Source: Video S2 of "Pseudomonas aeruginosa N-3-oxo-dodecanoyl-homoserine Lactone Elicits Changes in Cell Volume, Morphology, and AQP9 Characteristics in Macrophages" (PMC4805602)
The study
Bacteria use the small quorum-sensing molecule 3O-C12-HSL to signal to each other. The authors add the synthetic molecule to human primary macrophages, differentiated for 7–8 days from blood-donor monocytes, and examine cell shape, area, volume and the water channel aquaporin 9 (AQP9).

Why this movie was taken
It is the lower-dose movie (10 μM 3O-C12-HSL) in a set of five; the others show vehicle control (0.02% DMSO), 50 μM, an AQP9 inhibitor alone, and inhibitor plus 50 μM. Live cells on a glass-bottom dish, in medium without serum, were filmed with a bench-top microscope inside an incubator at 37°C and 5% CO2. The images are greyscale transmitted light with no fluorescent marker; AQP9 is not visible. Single panel, one frame per minute for 3 h (180 frames). No clock or scale bar is printed, and the scale of the file is not given.

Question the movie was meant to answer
How do the area, shape (polarised or rounded), motility and protrusions of macrophages behave over 3 h with 10 μM 3O-C12-HSL?

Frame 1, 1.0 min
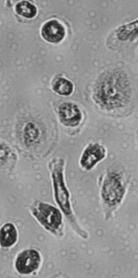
These are human primary macrophages, blood monocytes matured for about a week into adherent phagocytes that crawl by remodelling their cortex. In macrophages generally, Arp2/3-driven actin polymerisation pushes out lamellipodia, integrins grip the substrate and myosin II pulls in the rear. Water entering through AQP9 is thought to help by swelling the space behind the membrane so that filaments can grow into it. 3O-C12-HSL is a lipophilic bacterial signal that can enter host membranes and cells, and the experiment asks whether 10 μM of it alters spreading, polarity, motility and protrusions.

At this first minute the population is mixed, which is typical of donor-derived macrophages. Several cells are compact and round, thick enough to refract strongly and carry a bright rim, so they are probably weakly spread. Others have flattened into broad, thin sheets around a granular centre, presumably nucleus and organelles, with a faint lamella surrounding it. A few are polarised: one is stretched into a spindle with a blunt end and a long tapering process, and its wedge-shaped neighbour carries small, irregular protrusions at both ends. A still frame cannot show which end leads. This variety is best read as the starting state, since one minute gives no evidence yet of a response to the signal.

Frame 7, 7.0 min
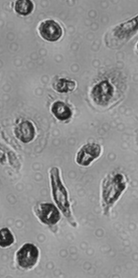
Many of the macrophages are pulling in and thickening, so in this interval contraction outpaces protrusion. In the two broadest cells the granular interior gathers into a compact, darker body by about 3–4 min, while a thin lamella stays out around it, ridged along one side in the right-hand cell. The cell between them rounds up more fully, leaving only small remnants at its edge. The spindle shortens by about a quarter from both ends, and its wedge-shaped neighbour rounds up but keeps a short tail.

Actomyosin tension, loosening adhesions or both could do this; neither is visible here. From about 4 min a small cell pushes out clear, rounded bulges, probably blebs, where pressure lifts membrane off the cortex. The response is not uniform: the elongated cell at the upper edge keeps its broad lamella. 3O-C12-HSL may be the trigger, but serum withdrawal or handling could also cause early retraction, so the vehicle control matters.

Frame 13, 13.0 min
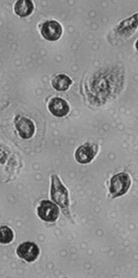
The macrophages now diverge: most keep rounding up, but one broad cell reverses its contraction. Between 7 and about 9 min, the right-hand broad cell's compact body flattens again into a wide granular sheet, with ridges along its margin that are probably ruffles or folds. Since its lamella had stayed out, adhesions there probably held while central tension relaxed. This suggests that early retraction need not be irreversible injury. Its counterpart on the left stays compact within a faint lamella.

The tapered cell at lower right steadily draws its tail into the body and is nearly round by 12–13 min. The small irregular remnants along its trailing side fit retraction fibres still attached to the substrate. The spindle shortens and widens as its lower process thins, so it too is losing polarity. The small cell's bulges subside to a rounded outline with a short point, as expected if cortex re-forms under blebs and pulls them in. Whether 3O-C12-HSL drives this still needs the vehicle comparison.

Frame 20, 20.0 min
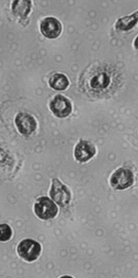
The macrophages are still mainly contracting, but a few protrude again, so their motile machinery is not simply shut down. The right-hand broad cell gathers its interior for a second time: the granular sheet is still wide at 15 min, then condenses between 17 and 20 min into a small, dark body. A mottled lamella stays out around it, so peripheral adhesions probably hold while the centre contracts. This repeat fits fluctuating actomyosin tension better than a single collapse.

The elongated cell at the upper edge now loses most of the broad lamella it had kept and narrows. The spindle shortens and widens as its lower process fades to a faint remnant. The tapered cell absorbs its tail, then forms small, changing projections on the opposite side, perhaps an attempt to repolarise. Meanwhile, the upper-left corner cell begins spreading at about 17 min through an irregular, ruffle-like front, probably actin-driven, while the round cell beside it stays compact. Such contrasting behaviour argues against uniform paralysis, but does not establish 3O-C12-HSL as the cause.

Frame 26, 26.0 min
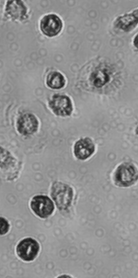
The balance now tips toward spreading in several macrophages, but without clear polarity. The former spindle loses its pointed upper end, mostly from 23 to 26 min, and becomes a broad, paler sheet with an uneven margin. The round cell touching it stays dark and compact, so the paling probably reflects real flattening rather than a focus change. Rear tension may be relaxing while actin pushes the membrane out on several sides, turning its earlier shortening into a change of shape rather than a collapse.

The upper-left corner cell keeps flattening, and the cell at the left border spreads further into view. The left broad cell develops curved ridges in its lamella from about 21 min, probably ruffles or folds, while the central rounded cell roughens into short projections. The right-hand broad cell stays condensed centrally, but its lamella becomes more streaked and asymmetric, suggesting uneven edge activity around a contracted centre. Several compact cells remain round, so the recovery is partial, and its link to 3O-C12-HSL is unresolved.

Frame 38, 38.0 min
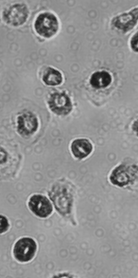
Contraction and protrusion now separate into regions of the same cell, and the former spindle regains polarity. It keeps its broad, granular upper sheet, while its diffuse lower fringe narrows from about 32 min into a pointed process, distinct by 36-38 min. Probably actin drives the broad margin while tension and a remaining adhesion shape the narrow end. The body has not clearly advanced, so front and rear remain provisional.

The right-hand broad cell goes the other way. Its lamella withdraws most visibly from about 30 min, leaving a tapered skirt on one side of a dense, rounded body, so the adhesions that outlasted earlier contractions are probably failing.

The right-border cell flattens on one side, the left-border cell spreads into a thinner sheet, and the left broad cell's lamella shows more evenly around it. Several compact macrophages stay round. Their small common shift probably reflects stage drift, not migration.

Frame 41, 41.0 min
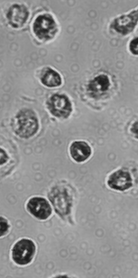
The macrophages are still cycling between contraction and spreading, and neighbours are out of phase. The right-hand broad cell reverses again: from about 40 min its dense body loosens on one side, granular cytoplasm moves into the skirt, and the skirt widens into a lamella with folded, ridge-like margins, probably ruffles. My suggestion that its adhesions were failing now looks too strong; enough attachment evidently remained to support re-spreading. The left broad cell's centre also flattens, becoming wider and paler, while arc-like ridges appear in its surrounding lamella by 41 min. The round cell beside the upper-left corner cell, compact until now, widens and becomes granular, with a thin crescent of edge around it.

Other cells contract. The right-border cell pulls in much of its flattened side and gains a bright, thick edge, the upper-left corner cell narrows and darkens, and the left-border cell's sheet draws back and folds. Local changes in myosin tension and actin assembly could explain these opposite behaviours. The former spindle keeps its broad end and pointed process without clear advance, so its shape activity is still not producing obvious migration.

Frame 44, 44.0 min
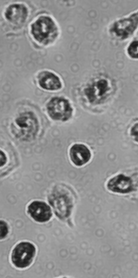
Several macrophages now contract at the centre while extending at the edge, so the two programmes run side by side within one cell. In the left broad cell, a dense, off-centre mass appears in the flattened centre at 43 min and sharpens by 44 min, while the surrounding lamella becomes more complete and gains concentric ridges. This is probably local actomyosin gathering of granular cytoplasm, with actin assembly and membrane folding continuing at the rim; a local ruffle or vertical movement could also darken that spot.

The right-hand broad cell continues re-spreading: its dense body opens further, and its ragged skirt becomes a rounder lamella with a smoother margin. The upper-left corner cell puts out a thin, creased sheet on its lower side. The right-border cell narrows at its inner end as a streaked lamella re-forms opposite, a tentative polarity. The former spindle keeps its tail without advancing, and the rounded cells remain compact.

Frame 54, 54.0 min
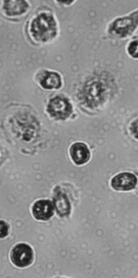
Both broad macrophages now spread together, as central contraction gives way to flattening. The left one first finishes its contraction, gathering its granules into a dense, rounded body by 49 min. By 52 min they have dispersed through a wide sheet, its lamella reaching further out. A release this quick fits myosin tension relaxing over a rim that stayed attached. The right-hand cell opens more gradually into a sheet with a ragged margin. The round cell beside the upper-left corner cell also flattens into a broad granular disc with a crescent of lamella.

The former spindle pulls in its tail, mostly after 49 min, and its body narrows while a folded, probably ruffling lamella persists opposite. Its front does not clearly advance, so this is rear retraction without crawling. The right-border cell rounds into a smooth oval, ending the polarity I suggested.

Some cells do move. The right-border cell, which is the formerly tapered one, now lies most of a cell diameter further out than at the start relative to its neighbours. The upper-left corner cell shifts outward beyond the common drift, another enters at the top edge, and the left-border cell withdraws almost out of view. The small upper cell grows a pale bulge, either a bleb or a new lamella. At 10 μM, motility is evidently not abolished.

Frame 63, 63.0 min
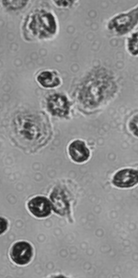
The macrophages are still renewing polarity locally, while central tension and edge spreading stay out of step. The former spindle regrows a process from about 57 min, a clear narrow tail by 63 min, while its opposite end widens into a granular sheet. The tail reaches beyond the earlier cell end, so it is probably renewed extension rather than only a fibre left by retraction. The round neighbour also changes: it develops a pointed free end by 59-60 min and becomes lemon-shaped, shifting slightly outward while keeping contact. Cortical tension, perhaps with pull at the contact, could do this.

The left broad cell partly regathers its granules by 59 min, but its lamella fills in around the lower and inner margins with concentric ridges. The right broad cell stays spread, its granules more evenly distributed. The corner cell has now almost left the field, so the formerly round cell beside it becomes the upper-left cell; it widens its lamella on one side as its dense body shifts opposite. The small upper cell's pale bulge disappears by about 57-59 min and smaller lobes appear elsewhere, favouring blebbing over stable lamella growth.

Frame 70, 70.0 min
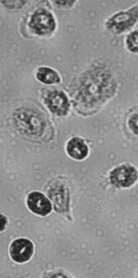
Several macrophages now reorganise where they spread rather than simply contracting or expanding. The central cell, compact for most of the movie, puts out a thin, ragged lamella on its upper outer side from about 67 min, so its long rounding has not ended protrusion. Small projections also appear intermittently between it and the right broad cell, suggesting contact at their edges. The right-border cell loses its smooth oval outline: it shortens, widens and grows short, spiky processes at its inner end, probably early actin-driven spreading.

The left broad cell flattens centrally while its lower lamella shrinks and the ridged inner side persists. The upper-left cell gathers its granules into a rounder body beside a remaining crescent of lamella. The former spindle confines its lamella to the broad end as one side straightens, reinforcing its polarity without clear advance.

The small upper cell has absorbed its lobes by 67 min, further evidence for blebbing. The lemon-shaped cell touching the former spindle rounds off its point into a smooth oval, so that tapering was transient.

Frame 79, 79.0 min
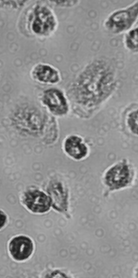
The macrophages are converting exploratory edge activity into more localised protrusions, and not all of it lasts. The central cell extends its outer lamella to a small knob by 75-76 min while its body becomes angular between the two broad cells. It then withdraws the sheet and is a compact oval by 79 min, with a clearer gap from the right broad cell, so tension probably outweighed weak new adhesions. The small projections between them are gone by 73 min, so any contact there was brief.

The left broad cell keeps its granular centre flat while its inner lamella narrows into one discrete lobe, probably where adhesion or actin assembly persists. The right-border cell replaces its spikes with a single short tail from about 73-75 min and becomes teardrop-shaped; that looks more like repolarisation than the early spreading I proposed.

The upper-left cell widens its folded lamella. The small upper cell and the spindle's long-compact neighbour both roughen late, showing that rounded cells can still remodel their cortex.

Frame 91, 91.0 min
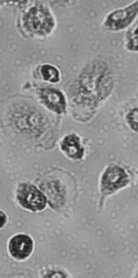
The former spindle gives up its tail and spreads as a fan, so its polarity was again temporary. A thin lamella emerges from about 81 min on the side away from its neighbour and becomes a broad arc by 87-89 min, with a ridged, probably ruffling rim and a clear zone excluding the granules. Actin assembly probably drives the edge outward as the tail shrinks and the body pales and flattens. The advance then levels off, with little displacement of the body. Its long-compact neighbour spreads at the same time: it widens, turns granular and grows a faint fringe on its free side, so rounding for over an hour did not fix its shape.

The teardrop-shaped cell instead lengthens its tail while the body stays nearly in place, so the tail is probably extending rather than being left behind by forward movement, and fine projections persist opposite. The right broad cell steadily pushes its lower margin outward into a lobe.

The central cell regrows its outer lamella, which narrows by 89-91 min into a process with a dark knob. The small upper cell condenses to one side beside a renewed pale lobe. The upper-left cell's dense granules disperse as it flattens, and the left broad cell's lamella widens. The round cell near the lower border stays compact.

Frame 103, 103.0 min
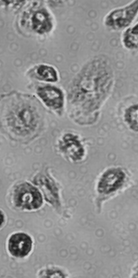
The macrophages redistribute their spread area again, and the fan reported at 91 min does not last. The former spindle pulls in its broad arc, mostly by 95-97 min, then narrows to a slender wedge pointed at both ends, so tension probably overcame young, weak adhesions. Its neighbour keeps spreading, and its fringe becomes a smooth, thin rim on the free side, clear by 103 min: one cell retracts while the other continues to flatten.

The right broad cell advances its lower margin steadily until about 103 min into a smooth, rounded lobe with few granules, as expected where an actin-rich sheet excludes organelles. The left broad cell first smooths its inner lobe into a wide sheet, then withdraws that edge after 97 min. A dark ridge there at 99-101 min is probably membrane folding as the edge pulls back, and the lamella ends rounder and more even.

The central cell absorbs its knobbed process by about 97 min. The small upper cell's lobe persists and broadens into a tapered sheet, so this one is probably a lamella, not a bleb. The compact cell below the broad pair bristles with short projections, while the upper-left cell regathers its granules to one side. The lowest round cell remains compact.

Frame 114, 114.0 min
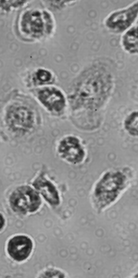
The macrophages keep trading contraction for spreading, now through contrasting redistributions of cytoplasm. The right broad cell stops extending: the smooth, rounded lobe on its lower margin holds its length while granules stay gathered above it, so the sheet is probably anchored and no longer being pushed out. The left broad cell contracts instead: its granules gather, its lower lamella recedes, and a curved ridge, probably folded membrane, appears beside the inner edge at 110-112 min.

The teardrop cell fills its tail with granular cytoplasm while the tip stays nearly fixed, so it flattens and broadens over an anchored end rather than crawling. The former spindle keeps shortening and thickens, leaving a faint lower remnant, while its neighbour's free rim reaches its widest by about 113 min. The upper-left cell spreads its granules within a rounder lamella. The small upper cell does so too until about 110 min, then condenses sharply.

The central cell's lower point roughens, then rounds off by 114 min. The compact cell below loses most of its bristles, so those were transient.

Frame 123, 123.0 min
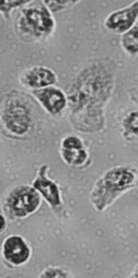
The macrophages keep redistributing cytoplasm, and even long-compact cells now remodel. The small upper cell shoots out a pointed process at about 117 min, withdraws it by 119 min, then disperses its dense body into an even granular oval, so its sharp condensation was reversible. The compact cell below the broad pair develops a deep crease, making two unequal lobes by 120-123 min. Cortical constriction or folding is likely; division would be unusual in mature macrophages, and no separation is visible.

The teardrop cell moves its dense granules into the broad end, leaving a paler, tapering sheet behind an anchored tip; this strengthens its polarity with only slight advance. The former spindle draws its upper end into a narrow, blunt stalk, while its neighbour's free edge spreads and becomes ragged.

The upper-left cell extends a granular sheet on one side. The lowest round cell shifts outward slightly and gains a thin crescent below, probably a small protrusion, the first clear sign that it too can still protrude.

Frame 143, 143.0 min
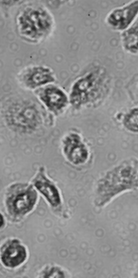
Contraction and spreading trade places again in the two broad macrophages. The right one withdraws its smooth lower lamella, leaving only faint arcs by 133-136 min, and gathers its granules into a denser body against the central cell by 143 min. Their touching margins become pointed, so a contact there may resist the pull. The left one flattens instead: its granules disperse, and its inner edge advances from about 130 min to form a rounded lobe beside the central cell, probably an actin-driven lamella.

The teardrop cell also spreads, thinning into a broad granular sheet with a concave side, as expected for an edge under tension between adhesions. The upper-left cell condenses by 130-136 min, then re-disperses its granules within a round outline.

The compact cell's crease largely disappears by 130 min, and although a shallower waist returns later, this favours folding over division. The former spindle sharpens at both ends without clear advance, and the lowest round cell roughens into a small knob. At 10 μM, cells still remodel late, mostly in place.

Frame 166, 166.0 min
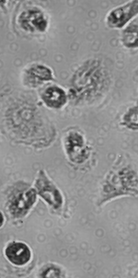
Spreading now has the upper hand again, and this time both broad macrophages share it. The left one turns its narrow inner lobe into a wide lamella by about 155 min, with concentric ridges and thinly dispersed granules, as expected when actin pushes a folded rim out while central tension is low. The right one stays dense until about 151 min, then opens into a pale sheet by 162-166 min, so its late contraction was reversible too. The central cell between them loses its pointed corners and rounds up, keeping only a small dark knob at the right-hand contact.

The compact cell below grows a thin, mottled fringe on its lower side from about 155 min, probably a lamella. The former spindle broadens into a triangle late, while its neighbour's granules collect toward their contact, leaving a paler free margin. The upper-left cell condenses, and its lamella shifts from below to the side opposite its dense body.

The teardrop cell regathers its granules, its concave edge held at a fixed tip. The lowest cell absorbs its knob and rounds, shifting slightly after 158 min.

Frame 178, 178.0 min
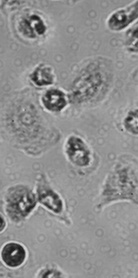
The macrophages end the film still remodelling in place, with the former spindle polarising once more. A faint knob beyond its lower end becomes linked to the body by a thin process at about 170-172 min, then moves slightly outward as the process thickens into a tail. This favours renewed extension over a passive retraction fibre, probably actin-driven along an existing attachment.

The small upper cell withdraws its granular sheet by about 172 min and becomes compact and spiky, as expected if tension overcame weak adhesions. The compact cell below the broad pair instead turns its mottled fringe into a smoother, thin lamella, and the teardrop cell spreads a broad upper margin above its still-concave edge. Both broad cells stay flat, so this spreading outlasts some earlier bouts.

The lowest round cell shifts by a fraction of its diameter without a visible protrusion, perhaps because it is loosely attached. At 10 μM, protrusion and contraction persist to about 3 h with little net crawling; attributing that balance to 3O-C12-HSL requires the vehicle movie.

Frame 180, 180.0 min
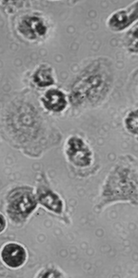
The macrophages keep remodelling their edges to the last frame, but two minutes brings only local changes and no crawling. The central round cell opens a small cleft on the side facing the left broad cell, and its lip lifts into a short point by 180 min, probably a ruffle or cortical fold. The former spindle's neighbour gathers curved ridges along its upper free margin, most distinct at 180 min, as expected if membrane folds there while the contact with the spindle holds. The compact cell below the broad pair keeps its lamella, although its edge again looks uneven, so the smoothing I described was slight.

Both broad cells stay flat, the spindle keeps its tail and the lowest cell stays round. Over 3 h at 10 μM, these macrophages therefore showed repeated, mostly reversible changes in area and polarity with little net migration: relative to one another, most cells that stayed in view end within about half a cell diameter of their start, and only the teardrop cell has moved by about a full diameter. How much of this is due to 3O-C12-HSL, and whether AQP9 contributes, cannot be judged without the vehicle and inhibitor movies.

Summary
Macrophages balance actin-driven edge extension against myosin tension and adhesion. None of these is visible here, so mechanisms are inferred from shape. The population began mixed, with round, broad and polarised cells. Contraction dominated the first 20 min: the spindle shortened and the broad cells gathered their granules, although the right one briefly re-flattened at 8-9 min. The share of the field covered by cells fell by about a fifth by 11-14 min. Spreading reappeared from about 23 min, neighbours then cycled out of phase, and coverage exceeded its starting value after about 90 min, partly because other cells entered. The right broad cell was dense at 38 min, spread by 70 min, dense again at 143-151 min and flat by 162-166 min. The left broad cell condensed by 49 min, spread by 52 min and ended as a wide sheet. The former spindle lost and regained a tail several times, becoming fan-shaped at 87-91 min. Its compact neighbour began spreading at about 78 min. The tapered cell rounded up, moved outward, then became teardrop-shaped and widened over a fixed tip. Most shape changes reversed; the lowest cell stayed essentially round.

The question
The movie answers partly. At 10 μM, area dipped early and then fluctuated around a rising trend. Polarity was usually temporary, and rounding was reversible in many cells but persistent in the lowest one. Protrusion continued throughout, as lamellae, tails and probable blebs. Net migration was low: after removal of the shared stage drift, ten of eleven cells ended within about half a cell diameter of their start, and one moved about a diameter. A few others entered or left at the edges. There was no lasting, population-wide rounding or arrest.

The companion movies help with interpretation. The vehicle field also lost a quarter to a third of its coverage in the first 15 min, so the early contraction need not be due to 3O-C12-HSL. The vehicle field did not re-expand, and about half of its cells moved by roughly a diameter or more, so later spreading with little displacement may be linked to the signal. In the 50 μM field, coverage rose without the early dip. Each condition is one small field with different cells and focus, so these differences suggest an effect but do not establish it.

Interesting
Neighbouring macrophages repeatedly gathered and dispersed granules out of phase. This could be cell-autonomous Rho/myosin cycling, or irregular fluctuation. The behaviour is clear, the mechanism uncertain. Measure area and granule radius over time with actin and RhoA reporters, then inhibit myosin II or ROCK.

Early contraction gave way to more spreading than at the start, whereas the vehicle field contracted and stayed low. Handling or serum withdrawal could cause the shared dip, and the signal could promote the later spreading, perhaps through AQP9, which in other cells promotes membrane protrusion (PMC3616121). Alternatively the cells may adapt or degrade the signal; human PON2 is a known lactonase (PMC10707464). I am moderately sure of the shared dip, less sure that the later rise is due to the signal, and have low confidence in degradation. Measure more fields and donors, assay the lactone by mass spectrometry, re-dose, and deplete PON2 or AQP9.

The former spindle and its neighbour stayed close or touching for 3 h. They spread together at 81-91 min, but then one retracted while the other kept spreading. Contact signalling might coordinate them, but this inconsistent pattern in one pair could be coincidence, so confidence is low. Correlate edge speeds in many paired and solitary cells, stain adhesion proteins, and separate pairs by micromanipulation.

